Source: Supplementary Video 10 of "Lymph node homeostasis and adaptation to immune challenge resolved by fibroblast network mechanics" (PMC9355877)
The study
The authors ask how fibroblastic reticular cells (FRCs), the fibroblasts that form the cellular network of mouse lymph nodes, set tissue mechanics, and test what the surface protein podoplanin (PDPN) does in them.

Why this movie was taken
It is part of an osmotic shock assay on an immortalised mouse FRC line. Cells were detached, left to settle for 30 min (still rounded), then given test medium. Three panels, one condition each: left, control cells in hypotonic medium (50 mOsm); middle, cells with PDPN knocked down by shRNA, in hypotonic medium; right, control cells in isotonic medium (the same dilution restored to 330 mOsm with mannitol). Phase contrast, 20x air objective, no fluorescent marker. One frame every 30 s; the printed clock runs from 0 to 4800 s, although the caption says 60 min. Only the middle panel still has an image in the last frame; the others are blank. Scale bar 10 µm.

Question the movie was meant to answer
How does cell size change over time in hypotonic medium, and does PDPN knockdown make any difference?

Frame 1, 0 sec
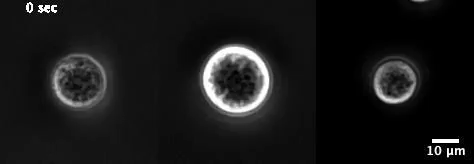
Each panel holds one detached fibroblastic reticular cell, an osmotic system whose plasma membrane passes water far more readily than solutes. In a lymph node these cells stretch through a network and carry load; here, with almost no adhesion, volume is set mainly by osmotic balance, while the contractile actomyosin cortex and its membrane attachments set surface tension. Podoplanin is known from other work to bind ezrin/moesin through its cytoplasmic tail and promote actomyosin contractility, so losing it may change how the surface yields. In 50 mOsm medium water should rush in, unfolding membrane reserves and loading the cortex; many cells then release ions through volume-regulated channels and shrink back. The isotonic control keeps the dilution but removes the osmotic drive.

All three cells are still round, with smooth edges, no spreading and no obvious blebs, as expected when cortical tension dominates over adhesion. Their granular interiors are intact, and the knockdown cell's strong bright rim suggests a thick, refractile sphere. They already differ in diameter: roughly 20 µm for the hypotonic control, 25 µm for the knockdown and 16 µm for the isotonic control. That could be natural variation or swelling begun before imaging, so each cell is best judged against its own starting size.

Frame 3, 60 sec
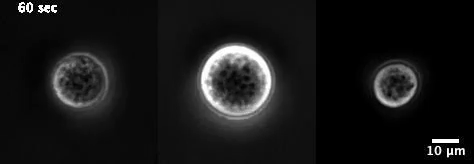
Both hypotonic cells are taking up water, while the isotonic cell is not, so the swelling follows the osmotic gradient rather than dilution of the medium. The knockdown cell widens steadily by about 5-6% in one minute, and the control by about 3%; if they stay spherical, that is roughly 15-20% and 10% more volume. The isotonic cell becomes slightly oval without clear net growth.

Swelling this modest probably draws on membrane already stored in folds and microvilli, since bilayers themselves stretch only a few percent. The control's flattened shoulder rounds out as it fills, consistent with internal pressure smoothing the surface. In the knockdown cell the rim dims along one side, perhaps because its cytoplasm is being diluted, though a focus shift could do the same. Neither cell blebs, so the membrane appears to remain held to its cortex. The knockdown's faster start fits a more yielding surface, but one cell with a different starting size cannot establish a PDPN effect.

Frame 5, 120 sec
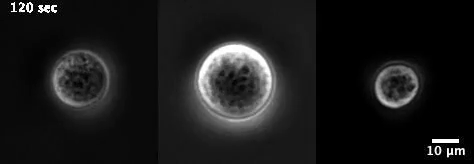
Water keeps entering both hypotonic cells at much the same fractional pace: in this second minute each gains about 4% in diameter, while the isotonic cell keeps its size and slight oval shape. The knockdown cell's early lead has therefore not widened, and its uptake is a little slower than in the first minute. Since the start, it has gained perhaps 30% in volume and the control about 20-25%, assuming spheres. That is far below the several-fold swelling a fall to 50 mOsm would allow, so both cells are probably still far from osmotic balance, with no volume recovery yet.

The knockdown cell's rim thins further along one side and its dark granules stand out more separately, consistent with water diluting the cytoplasm, although focus may contribute. Both surfaces stay smooth and unblebbed.

My earlier "more yielding surface" reading needs correcting: this gradient is worth hundreds of kilopascals, whereas cortical tension typically balances under about a kilopascal. PDPN loss would more plausibly affect water or ion permeability, or how much swelling the surface survives.

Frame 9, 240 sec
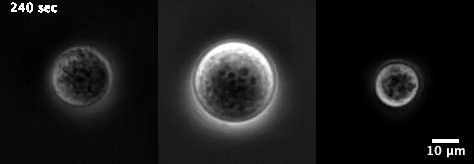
Both hypotonic cells are still filling, at a slowing and closely matched rate. Each gains about 5-6% in diameter over these two minutes, or 2-3% per minute, so the two cells do not yet differ clearly in water entry. Since the start, that makes about 50-55% more volume in the knockdown and 40-45% in the control, assuming spheres. Neither cell shrinks, so there is no net volume recovery, although hidden ion loss could already be slowing the swelling. Dilution of the cytoplasm is the simpler cause: each increment of water lowers the internal osmolarity and weakens the remaining drive.

In the knockdown cell, the bright margin thins and the central dark bodies become rounder and more distinct, some with paler centres. They may be vesicles or organelles swelling in diluted cytoplasm, though focus change could contribute. Both surfaces remain unblebbed, so the cortex and its membrane attachments appear to be accommodating the expansion. The isotonic cell relaxes from oval to round without growing, as expected from cortical tension at nearly constant volume.

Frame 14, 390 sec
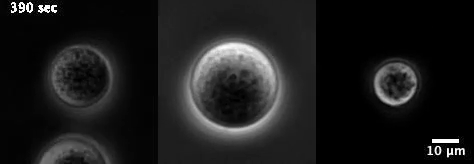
The knockdown cell keeps filling while the control's water entry is clearly tailing off, so the two now diverge. Over these two and a half minutes the knockdown gains about 6% in diameter and the control only 2-3%. Since the start, that is roughly 85-90% more volume and 50% more, assuming spheres; the isotonic cell is essentially unchanged.

This weakens my earlier view that dilution is the simpler cause of slowing: the less-swollen, smaller control should retain the stronger drive and has more surface per volume. Lower water permeability or ion loss through volume-regulated channels are better candidates, unless it swelled before imaging.

The knockdown's surface has grown by about half, well beyond bilayer stretch, so it must be using stored or newly delivered membrane. It stays unblebbed. Its dark bodies blur as the interior loses contrast, consistent with dilution or focus change, so organelle swelling remains unproven. A larger rounded cell drifting in beside the control shows that absolute size varies within this condition.

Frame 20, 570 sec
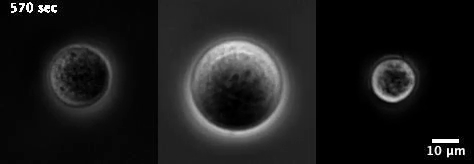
The knockdown cell is still taking up water, while the control has almost stopped. Over three minutes the knockdown gains about 4-5% in diameter, at a slower 1.5% per minute, reaching roughly 2.1 times its starting volume if spherical. The control gains only 1-2%, close to measurement error, and stands at about 1.6 times its start; the isotonic cell is unchanged.

A plateau near 1.6-fold volume is hard to explain by low water permeability, which would slow swelling rather than stop it, so I now favour solute loss. Volume-regulated channels could be letting out chloride, potassium and organic osmolytes about as fast as water enters, but a leaky membrane could do the same, and part of this cell's swelling may have come before the first frame. The control has not shrunk, so volume recovery is not shown.

The knockdown's surface is now about 65% larger yet still smooth and unblebbed, so it is probably still drawing on membrane reserves with its cortex attached. Its dark bodies fade further, which fits dilution or focus change.

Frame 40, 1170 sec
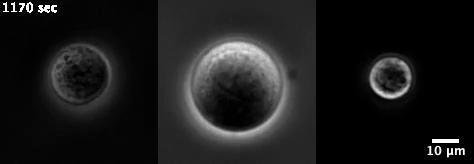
Swelling has stopped in both hypotonic cells. The knockdown cell, still filling at the last note, levels off within the next minute or two and then holds at 2.1-2.2 times its starting volume if spherical. The control holds near 1.6 times until about 900 s and then begins to narrow, ending this interval 2-3% narrower. The isotonic cell, stable at first, also narrows by 2-3%, so the control's change is not yet convincing volume recovery.

The knockdown's plateau also falls well short of the several-fold swelling expected at 50 mOsm, and cortex or membrane tension is too weak to balance the remaining gradient. So solute loss, which I had invoked only for the control, probably applies to both: the knockdown just settles later and larger. Volume-regulated channels opening at a higher threshold would fit, but so would small membrane leaks, and phase contrast cannot separate them.

Both surfaces stay round and unblebbed, with no sign of bursting. In the control, rounder dark bodies stand out near one margin, possibly swollen vesicles.

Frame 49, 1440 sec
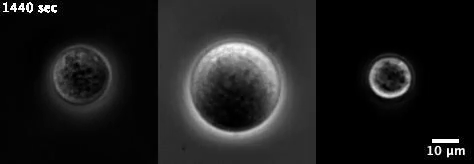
The knockdown cell nearly holds its swollen volume while the control is now slowly losing water. Over these four and a half minutes the knockdown narrows by no more than about 1%, so its water entry and exit are nearly balanced at about twice its starting volume if spherical. The control narrows by about 2%, or 6-7% of its volume, to roughly 1.4 times its start. The isotonic cell narrows by less than 1%, so the control's loss now exceeds the background drift and could be the first volume recovery, though the change is small.

This makes one of my alternatives less likely: if the membrane had become broadly leaky to small ions, macromolecules trapped inside should keep drawing water in, and neither cell is growing. Regulated loss of chloride, potassium and organic osmolytes fits better, though a brief leak that resealed remains possible.

Both outlines stay round, sharp and unblebbed, so the surface still contains the enlarged cytoplasm. The control's dark marginal bodies come and go as granules shift or leave focus, so they are weak evidence for swollen vesicles.

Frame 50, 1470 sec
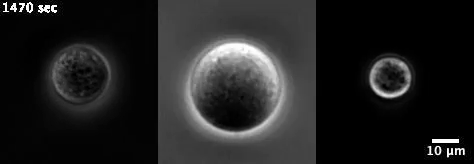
None of the three cells measurably changes volume over these 30 seconds. The knockdown cell stays on its swollen plateau, with water and solute fluxes still nearly balanced, and its smooth, unblebbed edge suggests that its enlarged membrane remains supported by the cortex. The control's slow water loss would narrow it by only about 0.2% in this time, too little to see, so the absence of change says nothing about whether its recovery continues. The isotonic cell is steady.

The knockdown's interior looks paler, but the cell-free medium around it brightens too, so this is an imaging change rather than fresh dilution. That also makes the earlier fading of its rim and dark bodies weaker evidence for dilution than I suggested; the diameter is the safer readout. In the control, the dark granules are arranged differently while the outline holds, probably from small movements of organelles or a slight roll of this loosely attached cell, though focus could contribute.

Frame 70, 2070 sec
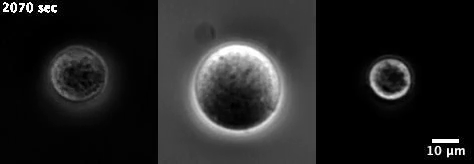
Both hypotonic cells are now shrinking, so water is leaving slightly faster than it enters. The knockdown leaves its plateau and narrows gradually by about 5% in diameter over these ten minutes, roughly 14% of its volume if spherical; the control, already declining, loses about 5% more. This leaves the knockdown cell near 1.75 times its starting volume and the control near 1.15-1.2 times.

The isotonic cell narrows by only about 1% meanwhile, which makes this better evidence for volume recovery than the control's earlier narrowing: evaporation or a general drift should shrink all three alike. Continued loss of potassium, chloride and organic osmolytes through volume-regulated pathways would draw water out. The fractional rates are now similar in the two cells, although the knockdown starts later, so PDPN loss has not visibly blocked recovery.

The knockdown's granules become more distinct, fitting a re-concentrating cytoplasm, though focus may contribute. A tiny irregularity appears at its margin, perhaps a membrane fold or granule; there is no clear bleb.

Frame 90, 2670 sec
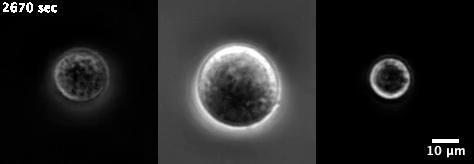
Both hypotonic cells keep losing water, extending the slow volume recovery. Over these ten minutes the knockdown narrows gradually by 4-5% and the control by about 3%, roughly 13% and 9% of their volumes if spherical, leaving about 1.5 and 1.05-1.1 times their starting volumes. The isotonic cell narrows by about 2%, so part of this shrinkage may be nonspecific. Continued loss of ions and organic osmolytes probably drives the rest. The similar fractional rates again suggest that PDPN loss has not weakened this cell's ability to shrink.

Shrinkage leaves the knockdown cell with surplus membrane. The marginal irregularity noted earlier becomes a tiny bright projection, and the nearby outline flattens slightly, so it may be a membrane fold, a very small bleb or attached material. Pale bodies and streaks emerge in the adjacent cytoplasm. They could be vacuoles: in other mammalian cells, including 3T3 fibroblasts, hypotonic medium makes vacuoles develop, many of them lysosomal (PMC11599563). Organelles coming into focus would look similar. The rest of the surface stays smooth, without rupture.

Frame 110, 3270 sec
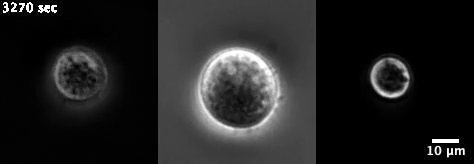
Both hypotonic cells go on losing water, so volume recovery continues. Over these ten minutes the knockdown narrows by 4-5% and the control by about 3%, reaching roughly 1.3 times its starting volume in the knockdown and about 1.0 in the control; the isotonic cell narrows by only 1%. The control is therefore back at its first-frame volume, and the knockdown, which swelled further, is approaching its own.

The knockdown's surface now has about a quarter less area to cover than at peak. Its single projection gives way to several short, thin ones along the same margin, which change position and number while the rest stays smooth. That makes a bleb or one stuck particle less likely, and suggests surplus membrane folding into microvillus-like processes, or actin pushing out filopodia. The control may do the same on a smaller scale, as faint short lines appear at its margin late in this interval. A pale round body inside the knockdown persists for several minutes, so it is probably a vacuole or swollen organelle rather than a passing granule; whether it formed from retrieved membrane cannot be seen.

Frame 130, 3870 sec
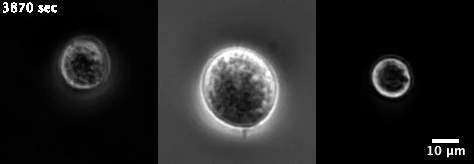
Both hypotonic cells keep losing water, now more slowly. The knockdown loses about 2% in mean diameter, leaving it near 1.2-1.25 times its starting volume. The control, allowing for its more oval shape, loses 2-4% and lies at or slightly below its first-frame volume. The isotonic cell also narrows by about 2%, as much as the knockdown, and is now roughly a quarter below its own starting volume. The present shrinkage is therefore no longer clearly a response to hypotonic medium. To sit near their original sizes in 50 mOsm medium, both cells would have to have shed most of their osmolytes, unless they were already swollen at the first frame. That is a large loss for regulated recovery alone, so injury cannot be excluded.

The knockdown narrows mainly in one direction, becoming slightly egg-shaped, which suggests that its slackening surface no longer rounds evenly. Its short processes disappear from one side and appear, change and vanish at two other margins. This fits dynamic microvilli or filopodia, although the cell may be rolling. The pale round body is lost after a minute or two, so calling it a vacuole was too confident.

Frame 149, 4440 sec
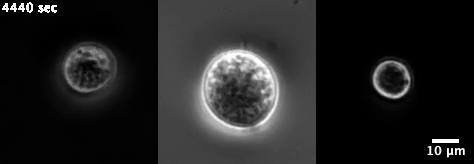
The control has stopped shrinking, while the knockdown cell still loses water slowly. The control's mean diameter stays within about 2% over nearly ten minutes, at or slightly below its starting volume. The knockdown narrows by 2-3%, reaching about 1.15 times its starting volume if spherical. The isotonic cell narrows by about 2% as well, so the knockdown's late shrinkage is no faster than this nonspecific drift. A halt near the original size is what volume-regulated solute loss would produce as its channels close, so it eases my concern about injury without excluding it.

The control's long axis gradually changes direction as dark bodies sharpen and shift around a persistent dark core. The cell is probably rolling, though slow cortical reshaping or organelle movement could contribute.

The knockdown now shortens mainly along its long axis and becomes rounder, which weakens my suggestion that a slack surface had stopped rounding evenly. Its short processes keep appearing and vanishing at two opposite margins, fitting dynamic protrusions or rolling. Its interior grows coarser and more mottled, perhaps as the cytoplasm concentrates, although focus may contribute.

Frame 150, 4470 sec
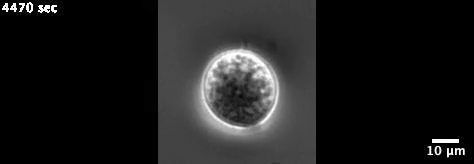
The knockdown cell does not measurably change volume over these 30 seconds. It stays nearly round and intact at about 27 µm across, roughly 1.15 times its starting volume if spherical. At its recent rate of water loss, half a minute would narrow it by only 0.1-0.2%, too little to detect, so this neither shows that its recovery has stopped nor that it continues. Its granules shift slightly within the same mottled cytoplasm, as small organelle movements or a slight roll would produce.

The two control recordings end here: both panels go blank at once, including the medium, so this is not lysis. The hypotonic control was last seen intact near its starting volume. The isotonic cell was intact too but about 11% narrower than at the start, nearly 30% less volume, which sets the scale of nonspecific shrinkage in this recording. From now on the knockdown has no comparison, so any further shrinkage cannot be checked against evaporation or drift, and whether the control would have stayed at its plateau is unknown.

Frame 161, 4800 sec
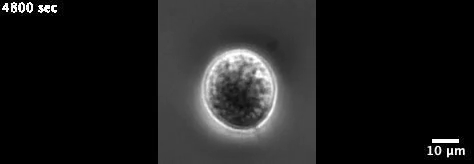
The knockdown cell changes shape more than volume. It narrows by about 2% across one axis and lengthens by about 3% along the other, becoming slightly egg-shaped again, so its estimated volume stays near 1.15-1.2 times the start. Continued water loss at the recent rate would reduce diameter by only 1-1.5% over this interval, near the measurement limit, so volume recovery may have slowed but has not clearly stopped.

The return of the egg shape keeps a slack, unevenly tensed cortex possible, though rolling of a non-spherical cell also fits. Short processes appear at the elongating end, change over several minutes and then mostly fade, fitting dynamic protrusions, while the rest of the surface stays smooth and intact.

Overall, this knockdown cell swelled longer and further than its control, about 2.1-2.2-fold against 1.6-fold, then lost a similar fraction of its peak volume and came close to its starting size, as the control did. That suggests a PDPN effect on the extent of swelling, but one cell per condition cannot establish it.

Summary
A rounded fibroblastic reticular cell takes up water osmotically, limited by the drive, water permeability and solute loss, while stored membrane and cortex must accommodate the expansion. From 0 s, both hypotonic cells swelled while the isotonic cell did not, at similar fractional rates for about four minutes. The control then slowed and levelled off by about 570 s, near 1.6 times its starting volume if spherical; the knockdown filled until about 660-870 s, reaching 2.1-2.2-fold. Neither blebbed nor burst. The control began to shrink from about 900 s; the knockdown nearly held until about 1470 s, then shrank too, probably through loss of ions and organic osmolytes. The control was near its starting volume by 3270 s, and at or slightly below it to 4440 s, its last image. The knockdown came back to about 1.15-1.2-fold at 4440-4800 s, having put out short processes as it shrank.

The isotonic cell narrows about 11% in all, nearly 30% of its volume, gradually from about 600 s. Some slow shrinkage is therefore nonspecific, especially after 3270 s, although from 1470 to 3270 s the hypotonic cells shrink much faster.

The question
Partly answered. In hypotonic medium, size rises over about ten minutes, levels off, then falls slowly. The isotonic cell does not swell, so the osmotic gradient, not dilution, drives the rise. The knockdown cell swells longer and further: 0, 390 and 870 s show this best; by 4440 s both are close to their starting sizes. Podoplanin may therefore limit swelling, but this is one cell per condition. The knockdown started larger and the control may have swollen before imaging. Two hypotonic control cells in the paper's Supplementary Video 9 (one with CLEC-2, one without) swell at least 2.2-fold, as far as this knockdown. Control variation alone could thus explain the difference. In Video 12 (water) one knockdown cell bursts at about 810 s while one control stays whole, so podoplanin could matter more for how much swelling a cell survives. Many cells, with volumes measured before the shock, are needed. The movie shows no mechanism, and cortical tension alone could not balance so large a gradient.

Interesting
1. Both cells plateau far below the roughly five-fold swelling expected of a simple osmometer. Early solute loss is likely (moderate confidence), through volume-regulated channels or injury. Block or delete LRRC8 channels, measure volume by fluorescence exclusion, and check membrane integrity with propidium iodide.

2. Both cells lose a similar share of their peak volume, a little under half, despite different peaks and a later start in the knockdown. Podoplanin might affect how far swelling goes before solute loss balances it, rather than later recovery (low confidence). Measure swelling and chloride-current thresholds in many cells, with podoplanin rescue and a mutant that cannot bind ezrin/moesin; podoplanin might alter channel activation by acting through the cortex.

3. Short, changing processes appear on the shrinking knockdown cell (from about 2670 s). Faint ones may also appear on the control around 3200 s, and a recovering control in Video 9 carries projections, so they are probably not specific to podoplanin loss. They could be surplus membrane folding, or filopodia from a remodelling cortex (their presence fairly sure, their cause uncertain). Image membrane and F-actin markers together, with and without latrunculin, and compare controls swollen to the same extent.

